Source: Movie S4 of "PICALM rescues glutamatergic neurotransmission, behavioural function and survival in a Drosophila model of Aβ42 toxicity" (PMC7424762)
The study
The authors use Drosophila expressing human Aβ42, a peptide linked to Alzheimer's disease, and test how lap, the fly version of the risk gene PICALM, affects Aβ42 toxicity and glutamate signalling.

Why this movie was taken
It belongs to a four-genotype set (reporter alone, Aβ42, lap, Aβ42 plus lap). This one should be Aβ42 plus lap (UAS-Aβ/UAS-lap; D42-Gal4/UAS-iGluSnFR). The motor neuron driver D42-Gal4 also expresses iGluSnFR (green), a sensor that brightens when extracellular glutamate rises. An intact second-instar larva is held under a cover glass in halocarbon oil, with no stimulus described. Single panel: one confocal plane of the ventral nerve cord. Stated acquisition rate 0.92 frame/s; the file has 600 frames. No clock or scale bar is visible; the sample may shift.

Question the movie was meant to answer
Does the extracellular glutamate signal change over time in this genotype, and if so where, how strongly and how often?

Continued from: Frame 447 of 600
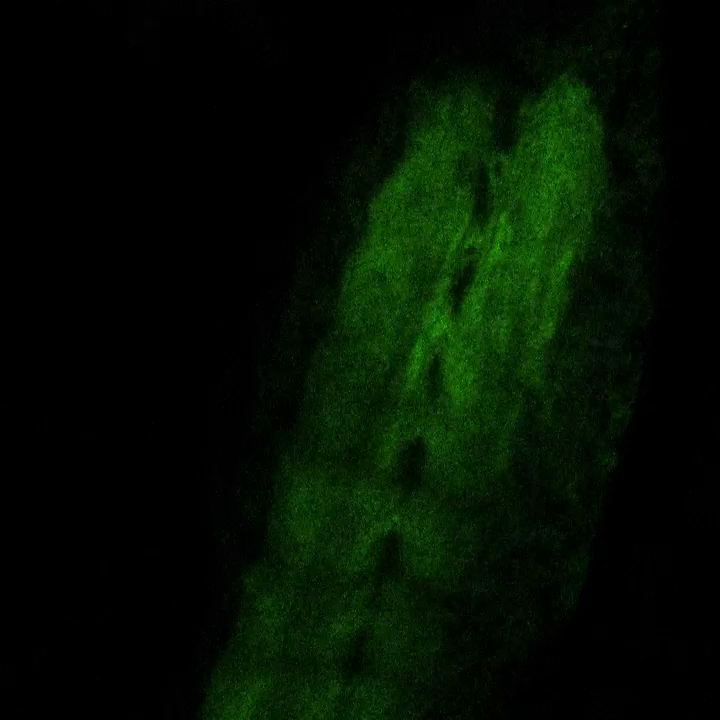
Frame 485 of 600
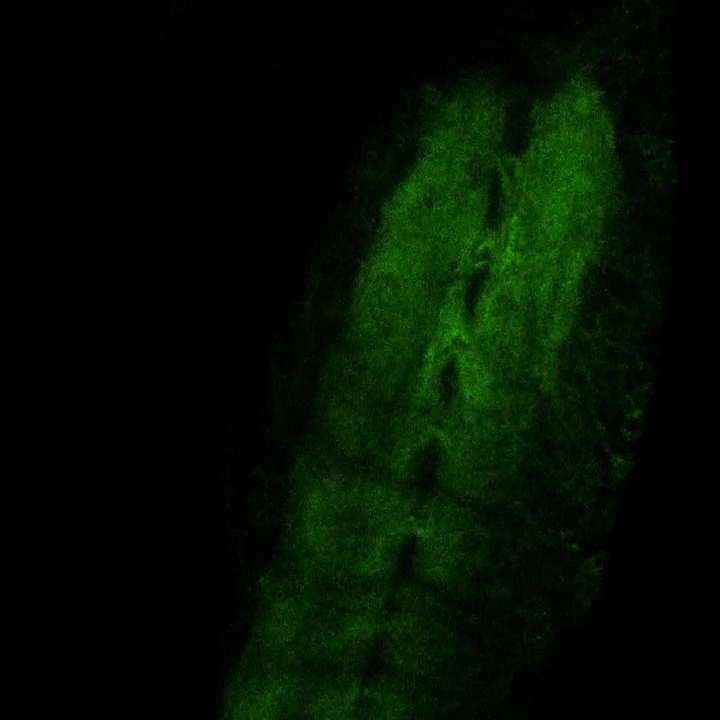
The neuropil stays near its glutamate baseline, with release and uptake apparently in balance and no clear burst. Around frames 450 to 453 the dimmer band's outer edge beside the first gap is slightly stronger, but the opposite band and the midline bundles strengthen by a similar amount and the edge is even again by frame 466, so this is refocusing after the slide rather than a pulse. From then on the midline gaps stay sharp, so defocus would not hide a rise. Release at this site therefore comes as separate bursts with silence between them.

The cord settles after its last slide into a slightly different focal plane. From frame 460, ring-like membranes appear outside the brighter band, with fine processes running toward the neuropil. These are probably motor neuron cell bodies and their primary neurites. That band's outer strip softens over the same period, which supports refocusing, not release, as the cause of its gain at frame 447.

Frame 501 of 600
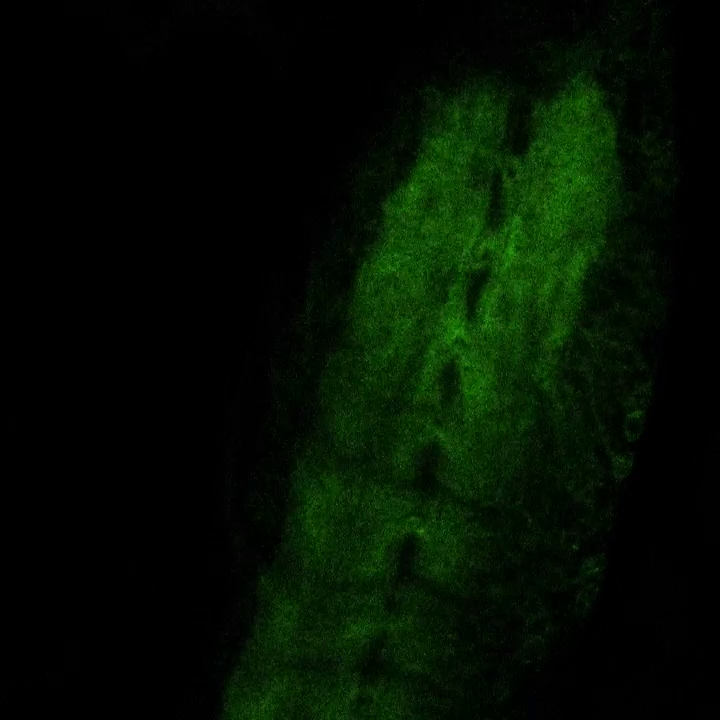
The dimmer band's neuropil releases glutamate again, and this time the rise clearly travels along the cord away from the separated end. The larva first jolts the cord, which blurs and slides from frame 486 to 489. From frame 490, as the gaps and bundles sharpen, the outer neuropil nearest the separated end brightens and peaks at frame 491, nearly 50% above rest. The next stretch along the edge peaks at frame 494 and the one beyond it at frame 496, each by about the same amount, while the first part fades. By frame 501 the whole edge is near baseline with the gaps crisp, which favours clearance over defocus.

Neighbouring segments recruited in sequence produce this kind of wave in other larvae. It runs opposite to the earlier pulses at this site and advances more slowly, taking two to three frames per gap instead of about one. In isolated larval nervous systems, waves in the two directions represent fictive forward and backward crawling, and the forward ones last about twice as long (PMC4918770), so the circuit may have switched programme. The opposite band brightens only weakly and evenly, which is probably refocusing.

Here movement precedes the visible pulse, though blur could hide its onset. The wave comes about 50 frames after the pulse at frame 441.

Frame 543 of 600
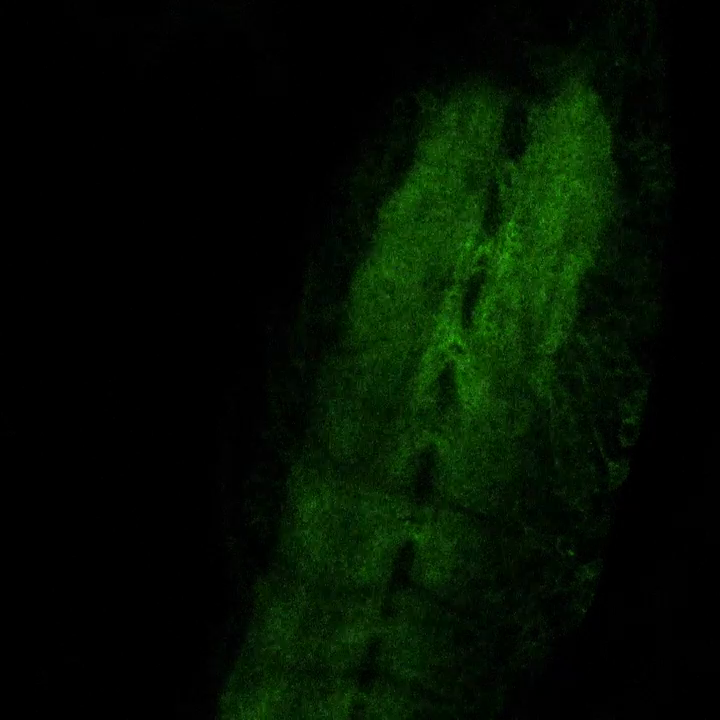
The motor neuropil has returned to a quiet glutamate baseline after the last pulse, with no sustained build-up anywhere in this plane. The outer edge of the dimmer band beside the first gaps, the site of the earlier pulses, stays even from frame 508 to 543. The midline gaps remain dark and distinct throughout, so defocus is not hiding a rise. Uptake, probably by glia, seems able to hold glutamate down between bursts even with Aβ42 and lap expressed together.

The larva is also still, apart from slight drift of the cord. The crossing neurites between the gaps sharpen somewhat, and the strips beside them hold their brightness while the rest is quiet. That fits densely packed sensor-bearing membrane better than ongoing release. Stillness and silence go together here, as in the other quiet stretches, which fits release that is tied to bouts of motor activity.

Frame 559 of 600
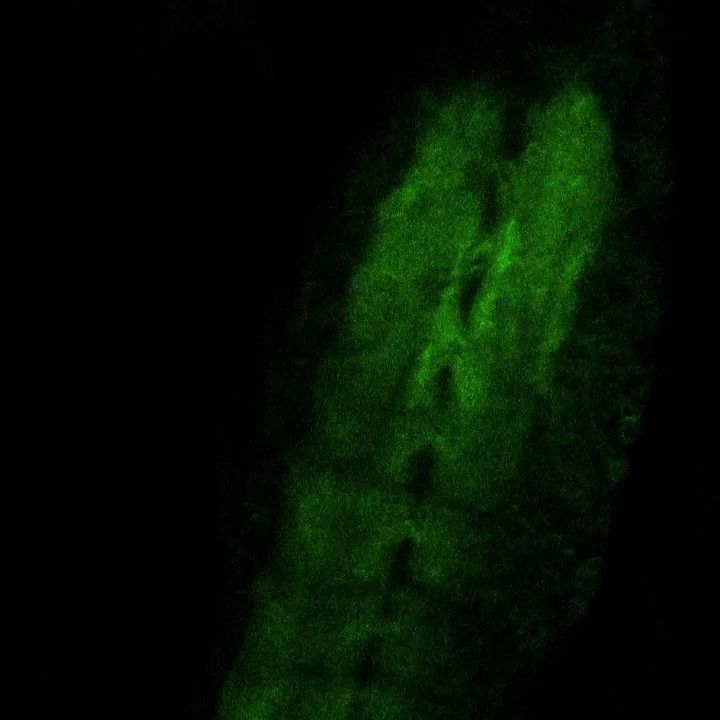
The dimmer band's outer neuropil releases glutamate again. From frame 545 it brightens beside the first gaps and reaches about 43% above rest at frame 547, while the opposite band changes little and the gaps stay recognisable, so refocusing alone explains this poorly. The bright zone extends toward the separated end and peaks there at frame 548. This is the direction of most pulses, at frames 143, 224, 281, 369 and 440, and the reverse of the wave at frames 490 to 496.

The cord then slides, mostly along its axis, by frame 551. It is back by frame 554 without the patch, leaving only a faint edge. Clearance within about eight frames is likely, probably through uptake, and a motor burst followed by body wall contraction again fits.

The pulse comes about 55 frames after the wave near frame 491 and about 105 after the pulse at frame 441. Such unequal spacing fits bouts of motor activity better than a steady rhythm. As the cord returns, both bands and the bundle beside the third gap strengthen up to frame 558, more likely refocusing than release.

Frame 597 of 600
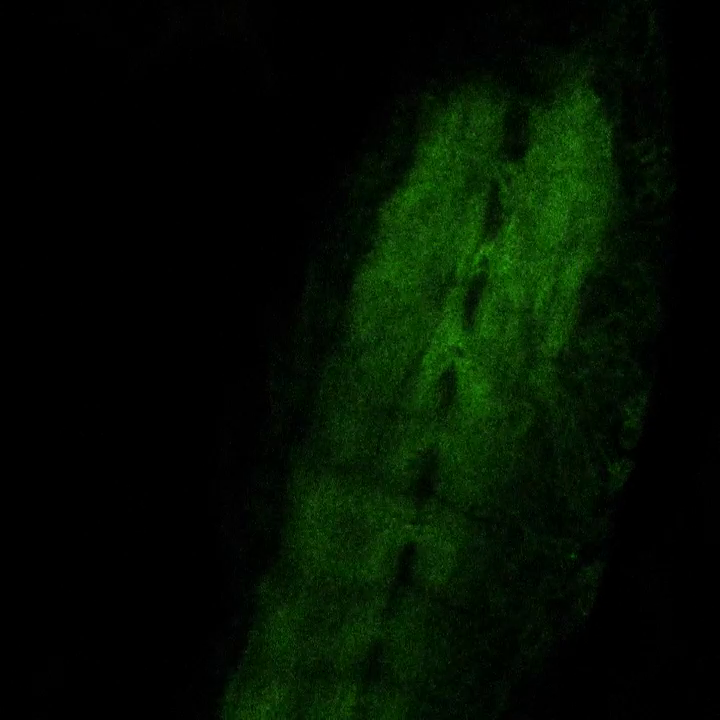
The motor neuropil rests at its glutamate baseline after the frame 547 burst, and the larva holds its cord almost still. The faint edge left beside the dimmer band's first gaps is even by about frame 572, and no new patch appears there through frame 597. The gaps stay dark and distinct, so defocus hides no rise.

The bright bundle beside the third gap fades by frame 565 and blends into the neuropil by frame 572. Meanwhile cell body membranes and their processes sharpen beside the brighter band, then soften by frame 597. That supports slow drift through focus, not release.

Over the movie so far, this genotype shows brief, local glutamate rises, strongest on one side, that recur irregularly, usually travel along the cord and clear within several frames. What lap changes requires the other genotypes.

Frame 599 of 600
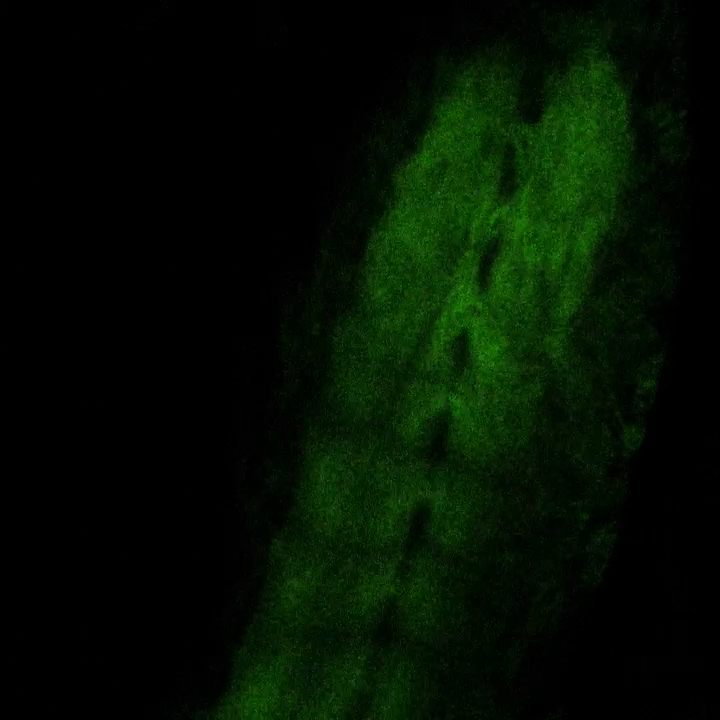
The larva moves its nerve cord once more as the movie ends, with no clear glutamate pulse. Most of the slide comes by frame 598, along the axis toward the separated end and slightly sideways, and the cord nearly settles by frame 599. Body wall contraction is the likely cause, as in the shifts at frames 322 to 325 and 404 to 406, which also lacked a visible pulse. Movement can therefore occur without detectable release at this site, although release in other planes would be missed.

The dimmer band's outer neuropil beside the first gaps remains diffuse and within a few percent of rest, without the discrete patch of frames 370 or 546. The neurite bundles around the third gap look stronger, but they change as the tissue moves, so refocusing is more likely than release. Far-end tissue again enters view bright on the dimmer side, consistent with dense sensor-bearing neurites. With the recording ending here, a pulse following this movement, as at frame 490, cannot be excluded.

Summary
Motor neurons carry iGluSnFR on their membranes, so the neuropil brightens when nearby terminals, probably of interneurons, release glutamate; uptake, probably glial, and diffusion then restore baseline. The neuropil was quiet between brief pulses in the outer neuropil of the dimmer band beside the first midline gaps. Thirteen stand out, peaking near frames 36, 53, 80, 102, 108, 145, 192, 225, 282, 371, 441, 491–496 and 547, with a doubtful one near 13–17. Each raised the local signal by about 30 to 55% and cleared within about 15 frames, usually far fewer. The opposite band often took part more weakly, and led at frames 33 and 79. Most pulses with a readable order moved toward the separated end; the wave at 490–496 moved away from it. Body wall contraction probably caused the cord's slides, which followed many pulses but also came without one (322–325, 404–406, 598). No lasting build-up appeared, although Aβ42 and lap should both be expressed. All 600 frames appear to be distinct images, so at the stated 0.92 per second the movie lasts about 11 minutes.

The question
The movie answers it for this genotype. Extracellular glutamate does appear to change over time: at least thirteen probable pulses, strongest at one lateral site near the cord's separated end. Frames 369–372 are the clearest, because the gaps stayed crisp and the cord was nearly still; frames 102, 108, 281–282 and 440–441 also began with little movement, while 80, 192 and 490–496 overlap more with it. Pulses came about 6 to 90 frames apart, or roughly 7 to 100 s on the stated rate, without a regular rhythm. A typical pulse stayed above half its peak at one place for two to six frames, about 2 to 7 s. These sizes are display brightness, not calibrated glutamate. Movement and a single plane limit certainty, and one genotype cannot show lap's effect.

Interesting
First, release recurs mainly on one side. A local premotor circuit may burst repeatedly onto motor dendrites, with weaker drive opposite. I am moderately confident of the recurrence and less so of the asymmetry, since a tilted cord could hide the other side. Volumetric imaging with a second, glutamate-insensitive membrane marker would test this.

Second, cord movement often closely follows a pulse, which would fit a motor burst driving contraction. Confidence is moderate: movement also occurs alone, precedes the wave near frame 490, and does not follow at once the small pulses at 53 and 102. Recording muscle calcium alongside iGluSnFR, or imaging isolated cords, would separate motor output from movement artefact.

Third, pulses travel along the cord, toward the separated end by about one gap per frame at 143–146, 224–225, 281–282 and 369–372, but away from it, two to three times more slowly, at 490–496. The rounded, separated end is probably the posterior tip. If so, the common direction is that of backward crawling and the single slow wave that of forward crawling; in isolated larval nervous systems forward waves also last about twice as long as backward ones (PMC4918770). Confidence in the two directions is fairly high, and in the behavioural reading low to moderate. Faster imaging of more segments on both sides, with known orientation, would test it.

